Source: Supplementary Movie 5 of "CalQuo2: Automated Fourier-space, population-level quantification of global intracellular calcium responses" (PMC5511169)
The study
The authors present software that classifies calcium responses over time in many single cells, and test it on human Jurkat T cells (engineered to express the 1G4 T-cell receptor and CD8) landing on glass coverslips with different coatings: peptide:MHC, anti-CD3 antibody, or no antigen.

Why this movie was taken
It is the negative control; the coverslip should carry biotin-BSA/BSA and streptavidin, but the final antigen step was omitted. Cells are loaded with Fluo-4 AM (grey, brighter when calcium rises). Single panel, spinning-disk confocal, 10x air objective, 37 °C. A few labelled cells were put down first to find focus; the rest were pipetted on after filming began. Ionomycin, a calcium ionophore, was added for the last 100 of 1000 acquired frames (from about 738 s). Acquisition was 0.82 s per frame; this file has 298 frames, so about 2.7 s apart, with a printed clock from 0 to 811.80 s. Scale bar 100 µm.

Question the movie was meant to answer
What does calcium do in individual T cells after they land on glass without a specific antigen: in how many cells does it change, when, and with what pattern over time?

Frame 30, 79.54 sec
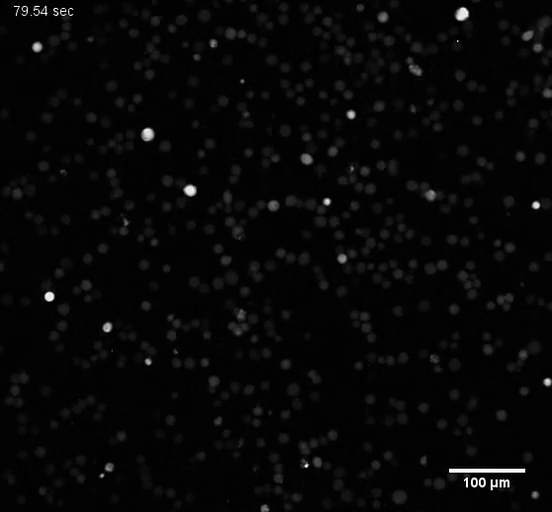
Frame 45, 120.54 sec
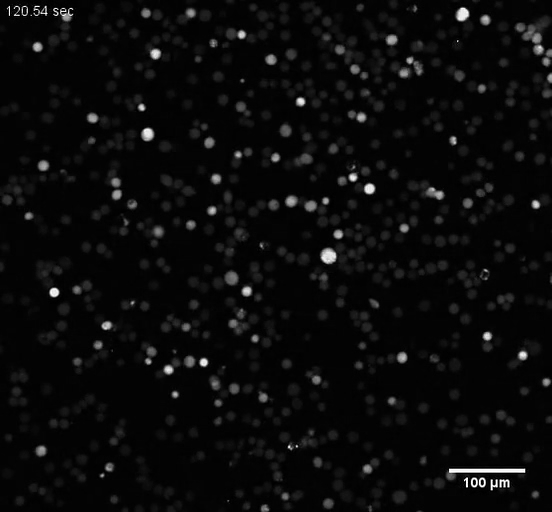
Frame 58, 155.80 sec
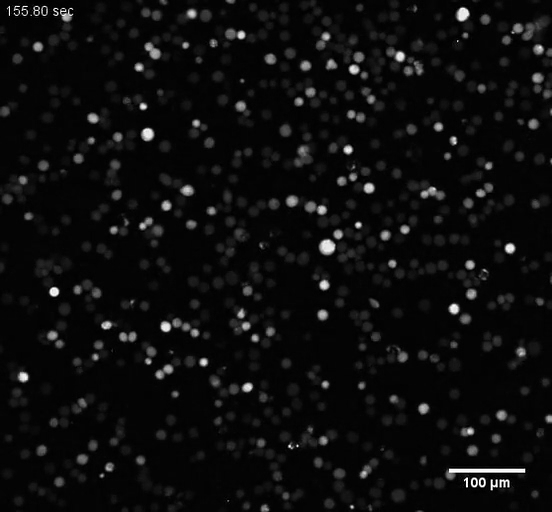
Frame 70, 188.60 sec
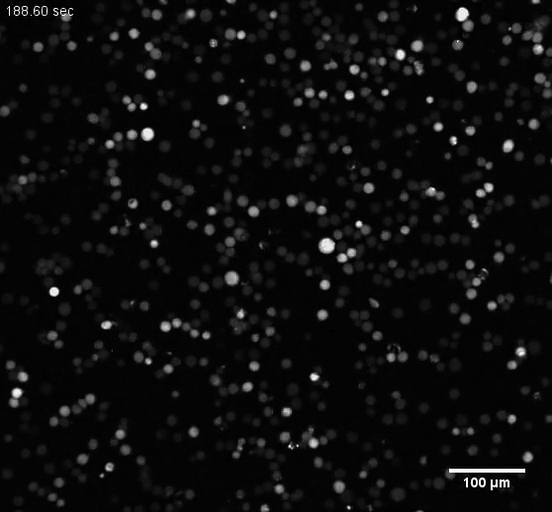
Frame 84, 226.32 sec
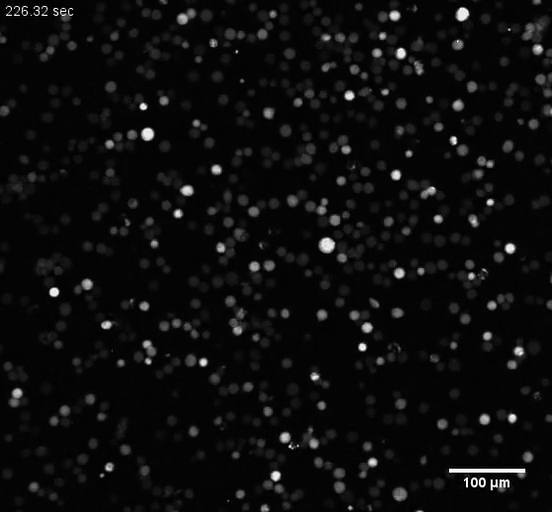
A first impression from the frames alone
Most cells fire at least once without antigen, so the control surface is recruiting rather than silent. Seen and tracked in the notes: about three-quarters of tracked cells at least double their Fluo-4 signal before ionomycin, yet no more than about a quarter are raised together. A single-frame count hides this. The stimulus may be a low, continuous probability of firing rather than a few pre-activated cells. One guess beyond kinetic segregation of CD45: the exposed top layer should be streptavidin, which carries an RYD motif reported to mimic RGD and engage integrins, so the omitted antigen step may leave an adhesive ligand exposed. The movie does not identify the trigger.

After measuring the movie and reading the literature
Most T cells flash calcium without antigen
On the glass meant to be a blank control, 402 of 500 tracked T cells flashed with calcium at least once in eleven minutes, although no more than about a third were lit at any moment; the paper already plots this, and what triggers it is untested.

The deciding test, cells that never touch a surface, cannot be made from these movies, and the best internal substitute came out against a contact trigger (19 of 41 late-starting tracks raised almost at once). What follows is therefore firm about the firing and open about its cause.

The control surface is not silent. Of 500 tracked cells, 402 at least double their Fluo-4 signal before ionomycin and 299 do so two or more times; about 75% pass a 3-fold, six-frame criterion. The traces are clear calcium transients: sharp rises to about five times baseline lasting about 50 s. Blank spots beside cells give almost no events, 34 of 1,060 events coincide with a neighbour's, and cells barely move at onset. At most 33% are raised together, later about 20%. The observation stands, with a higher ceiling than the first reader gave.

The reading needs amending. 'Not a few pre-activated cells' is supported. 'A low, continuous probability' is only partly so: the rate of first spikes falls with time while cells that have fired keep firing faster, and a responder mixture fits better than one rate, although firing in the two halves is only weakly correlated. Among 439 early landers, 4% are raised on arrival and 34% about 110 s later. That argues against steady spontaneous firing but does not separate contact from the shock of transfer.

In four antigen movies, 84-91% of cells also fire, but nearly together, mostly once, and few remain raised late. In this one control movie, more cells are active late than in any of those.

The source paper already reports the core. Figure 5 plots a control triggering fraction of about 0.71, not significantly different from antigen, a longer triggering time and the largest oscillatory fraction. The text calls the first unexpected and reads oscillation as weak stimulation. With EGTA the control's plotted triggering fraction is unchanged while its oscillation is much lower, which suggests, by inference, that first responses can come from stores while repeats need outside calcium.

The streptavidin-integrin guess is untested: every coverslip carries streptavidin, and I found no open paper for the motif claim. The nearest other paper I opened reports antigen-free signalling of Jurkat T cells on ligand-free bilayers, reduced by BSA blocking and in TCR-deficient cells. What is left as new is kinetic detail from one movie. The finding is real, but in the source paper, so I score it low.

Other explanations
1. Response to transfer (pipetting shear, temperature, low-calcium buffer, laser onset) rather than contact, about 25%. For: transfer and landing coincide; late-starting tracks are raised from the start; HBS had no added calcium. Against: antigen coverslips, with the same transfer, give a much more synchronous response, so the surface does shape it. Not excluded.
2. Ongoing spontaneous spiking independent of surface, about 12%. For: no suspension control; late-starting tracks. Against: 4% of 439 early landers raised on arrival versus a later 20-33%. Not excluded.
3. Focus, passing cells, neighbour light, under 3%: contradicted by the a check controls.
4. A few pre-activated cells only: contradicted by 402 of 500.
Within the contact reading, untested: streptavidin RYD-integrin adhesion (all coverslips share the streptavidin layer, so these movies cannot isolate it), CD45 exclusion at close contacts, TCR engagement.

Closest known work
PMC5511169 (source, opened): the same observation, plotted. Left as new: only the kinetics (instantaneous fraction, hazards, intervals), from one movie.
PMC7859345 (opened, passages): nearest other paper. Jurkat T cells signal on ligand-free nickel-lipid bilayers (41% at 5 wt%, 60% at 10 wt%), more slowly than on OKT3 glass; BSA blocking lowered signalling to 11% with CD45 exclusion preserved; TCR-deficient cells signalled less. Same: antigen-free delayed signalling on a supposed control surface. Differs: lipid surface, first response only.
PMC8488633 (opened, passages): calcium triggering of Jurkats on CD58 bilayers; low triggering (3-6%) with soluble UFab. Differs: bilayers.
PMC4643230 (opened, passages): Lck-deficient Jurkats still respond in 20% on anti-CD3/CD28 glass, normal 60%. Differs: antibody present.
PMC3784497 (opened, passages): spontaneous oscillations without specific stimulus; about 20% of naive T cells on non-stimulating cells. Differs: mouse cells, lower fraction.
PMC10641176 (opened, passages): anti-CD3 oscillations in Jurkats sustained by calcium entry. Differs: antibody stimulated.
Streptavidin RYD adhesion: two searches, nothing relevant; unverified here.

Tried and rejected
Tests the claim needs and their state. Artefact controls (blank spots, neighbour onsets, position jumps, track length): run, passed. Synchrony against antigen: run, 4 movies. Constant rate versus mixture: run, constant rate disfavoured, but a sharp two-class split is not shown. Contact versus time since transfer by late landers: run on 41 tracks, came out against contact, not clean. Cells never touching a surface, integrin block, TCR- or Lck-deficient cells, streptavidin-free coating: cannot be run here. A first run of the measurement script gave no output and was redone in parts.
Other measurements against a simple reading: spikes shrink with order (median peak 6.9x for the first, 4.1x for the fourth; 66 to 44 s), so late events are harder to detect.

